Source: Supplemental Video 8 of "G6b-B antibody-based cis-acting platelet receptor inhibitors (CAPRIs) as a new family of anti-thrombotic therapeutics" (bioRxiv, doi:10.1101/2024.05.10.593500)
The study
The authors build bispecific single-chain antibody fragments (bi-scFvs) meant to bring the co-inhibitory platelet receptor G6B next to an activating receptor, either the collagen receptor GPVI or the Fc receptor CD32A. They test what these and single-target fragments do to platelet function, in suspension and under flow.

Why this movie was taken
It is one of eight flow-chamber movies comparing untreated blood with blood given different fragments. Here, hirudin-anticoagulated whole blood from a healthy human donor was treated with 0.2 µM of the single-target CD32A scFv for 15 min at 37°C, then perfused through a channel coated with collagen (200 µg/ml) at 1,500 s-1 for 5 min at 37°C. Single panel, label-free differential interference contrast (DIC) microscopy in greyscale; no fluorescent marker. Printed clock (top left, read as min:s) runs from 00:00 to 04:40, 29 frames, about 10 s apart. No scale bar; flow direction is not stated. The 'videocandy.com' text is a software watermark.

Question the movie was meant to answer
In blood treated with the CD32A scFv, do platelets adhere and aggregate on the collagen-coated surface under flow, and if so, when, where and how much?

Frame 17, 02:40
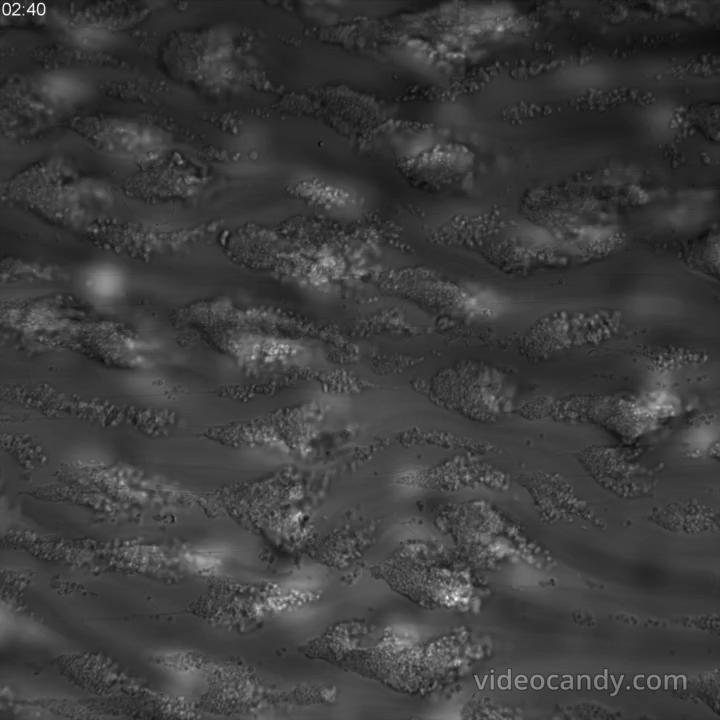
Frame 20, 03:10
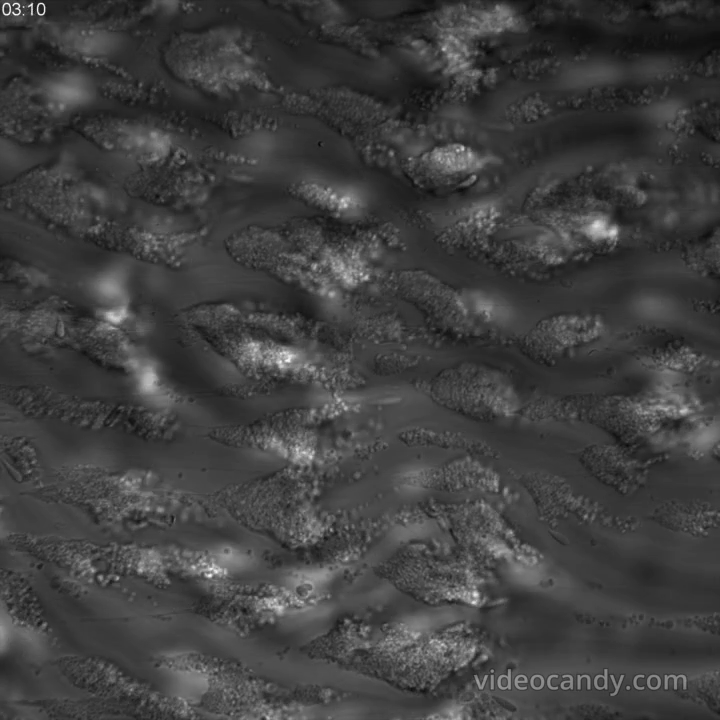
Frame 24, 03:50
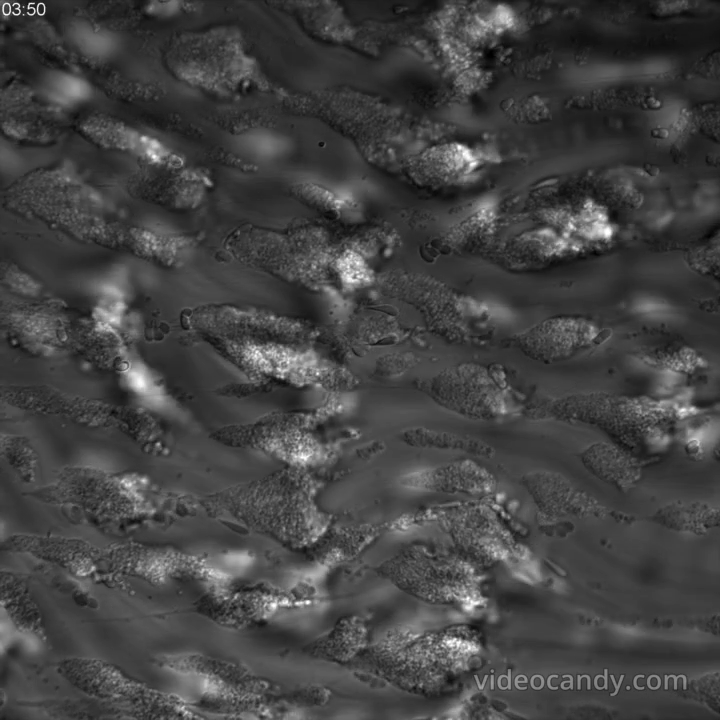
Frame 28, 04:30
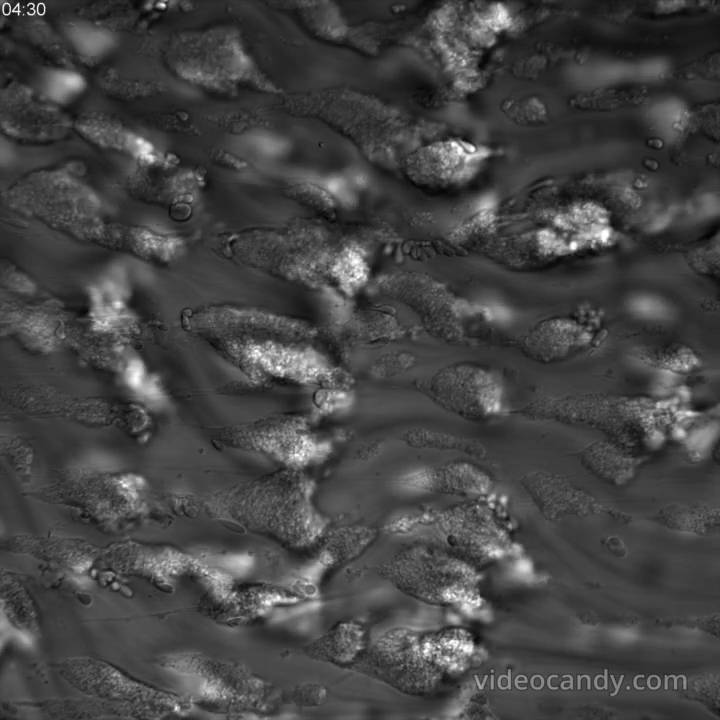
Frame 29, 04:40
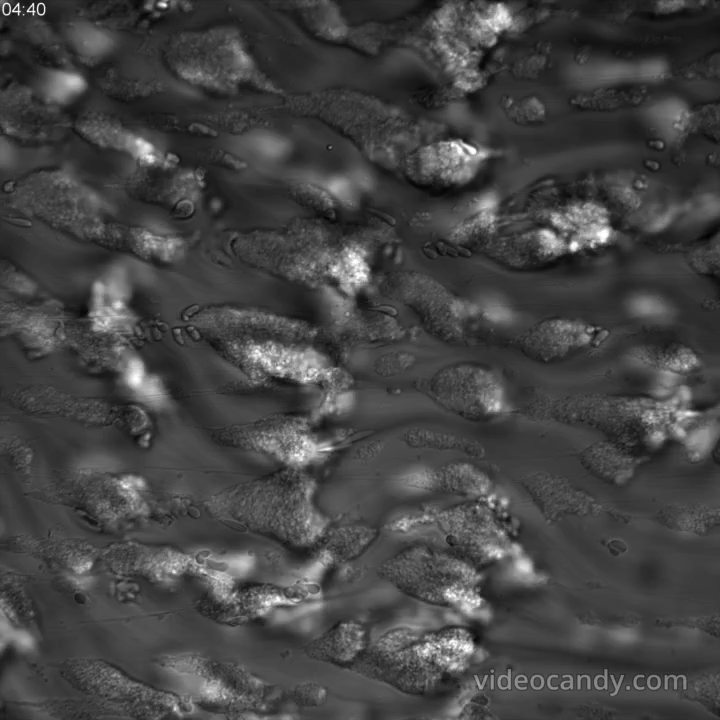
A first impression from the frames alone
Flow-aligned platelet streaks reorganise into transverse and oblique thrombus chains, and blood lanes turn sinuous. Seen: until about 01:30 platelet islands and flow streaks run almost parallel. From about 02:10 the streaks bend, and by 03:00-03:20 the broad downstream ends of several thrombi line up across the flow with narrow links, while a second group forms an oblique barrier. Known: shear and sheltering control where platelets deposit. Inference: each thrombus may deflect flow so that low-shear pockets fall beside its neighbour's tail, so growth selects transverse chains. This collective patterning goes beyond single-thrombus tail growth. Chance spacing of the first seeds is the main alternative.

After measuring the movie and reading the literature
Crowded clots bend flow; one chain stays unexplained
As platelet clumps on collagen grow, the pattern stops running straight along the flow, as it also does in untreated blood, and one row of clumps joins across the flow; across the fields, joining was no more common than independent growth gives, though that one row was not predicted by its starting pattern.

What could not be tested comes first: ten-second frames without depth give no local flow or shear, and there is one field per condition.

Platelets on collagen first gather in islands drawn out along the flow. In this movie the pattern changes after about two minutes, as the first reader described. The share of coarse structure more than 30 degrees off the flow axis rises from 0.15 at 02:00 to 0.43 at 04:40. Left of centre, a row of thrombi with blunt downstream ends becomes joined by narrow bridges between about 02:30 and 03:20, and red cells later lodge there. This is not drift or saturation, although parts are out of focus.

Bending is not particular to the CD32A fragment. It occurs in five of six movies opened, including untreated blood, weakly with GPVI scFv, and not in the glenzocimab field, which becomes more flow-aligned. It accompanies heavy growth, as expected if blood winds between crowded obstacles (inference). A clear transverse chain was seen in one of five other movies, G6B-CD32A.

The proposed mechanism holds that neighbours select chains. The reader's own refuting test was growth from the same seeds without interaction. Transversely linked pairs exceeded that at p<0.05 in none of six movies; here there were 9 against 12.1 expected. Gaps filled faster than two independent fronts in none of 24 comparisons, although that test is biased downward. Flanks beside aligned tails showed no pooled excess, -0.051 early and +0.007 later, although individual movies varied: three of six and then four of six leaned the other way.

Some results go against simple crowding. The named chain exceeded all 40 simulations in three settings (p=0.024, the floor), so the modelled seeds do not predict it; its place was chosen after viewing, which weakens that number. Line scores beat shuffled images in 4 of 24 tests, and beat passive growth in one of six movies, the vehicle. Local bridging behind blunt thrombi thus remains possible for this one chain. Transverse selection as a general rule is not supported.

The paper plots coverage and volume, and reports no effect of CD32A scFv on collagen; its end-point images show merged and branched thrombi without comment. Known work links aggregate shape to local shear and to downstream deceleration zones. What is left as new is small: the time course of bending across conditions, and one chain of untested cause.

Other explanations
1. Local bridging in overlapping lee zones of a few blunt thrombi: about 22%. For: small platelets gather behind blunt ends in this chain at f16-20 and the chain exceeds passive growth. Against: no pooled excess beside aligned tails; location chosen after viewing.
2. Collective selection of transverse chains across the field: about 8%. For: the chain box, and 4 of 24 line tests. Against: linked pairs above chance in 0 of 6 movies, gap fill above prediction in 0 of 24. Flow untested.
3. Out-of-focus height and DIC shading as the main cause of apparent links: about 5%. Against: in-focus platelets in the gaps and lodged red cells.
4. CD32A scFv effect: not supported, since vehicle also bends and the paper states no effect.

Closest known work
Nearest opened: PMC10358939 (keyword passages), image-based simulation of flow around platelet aggregates on collagen at 800-4000 s-1: same link of aggregate shape to local flow; neighbour chains not found in the passages read. PMC6763557 (keyword passages), review: pre-existing thrombi alter local flow, and aggregation is favoured in the downstream deceleration zone; same lee growth, at the scale of a stenosis, without transverse ordering. PMC12581891 (keyword passages): aggregate growth in low-shear recirculation beyond stenoses; different geometry. PMC6627598 (keyword passages): growing thrombi alter wall shear. PMC4682839 (opened, a check, only references returned; abstract): flow around grown thrombi. Left as new: at most the time course of bending across conditions and one transverse chain, whose cause is untested.

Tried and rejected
Early texture masks merged flow streaks with platelets; an Otsu-based threshold was better at f9-15 but over-covers from f20, so growth tests stop at f17-19. Drift and saturation rejected. CD32A-specific effect rejected (vehicle). Misalignment values before about 01:20 are unreliable in sparse fields. The passive-growth model (random rate per seed, elongated and downstream-shifted) was hand-set, not fitted. Searches found no report of neighbour bridging or transverse banding, which does not prove absence.

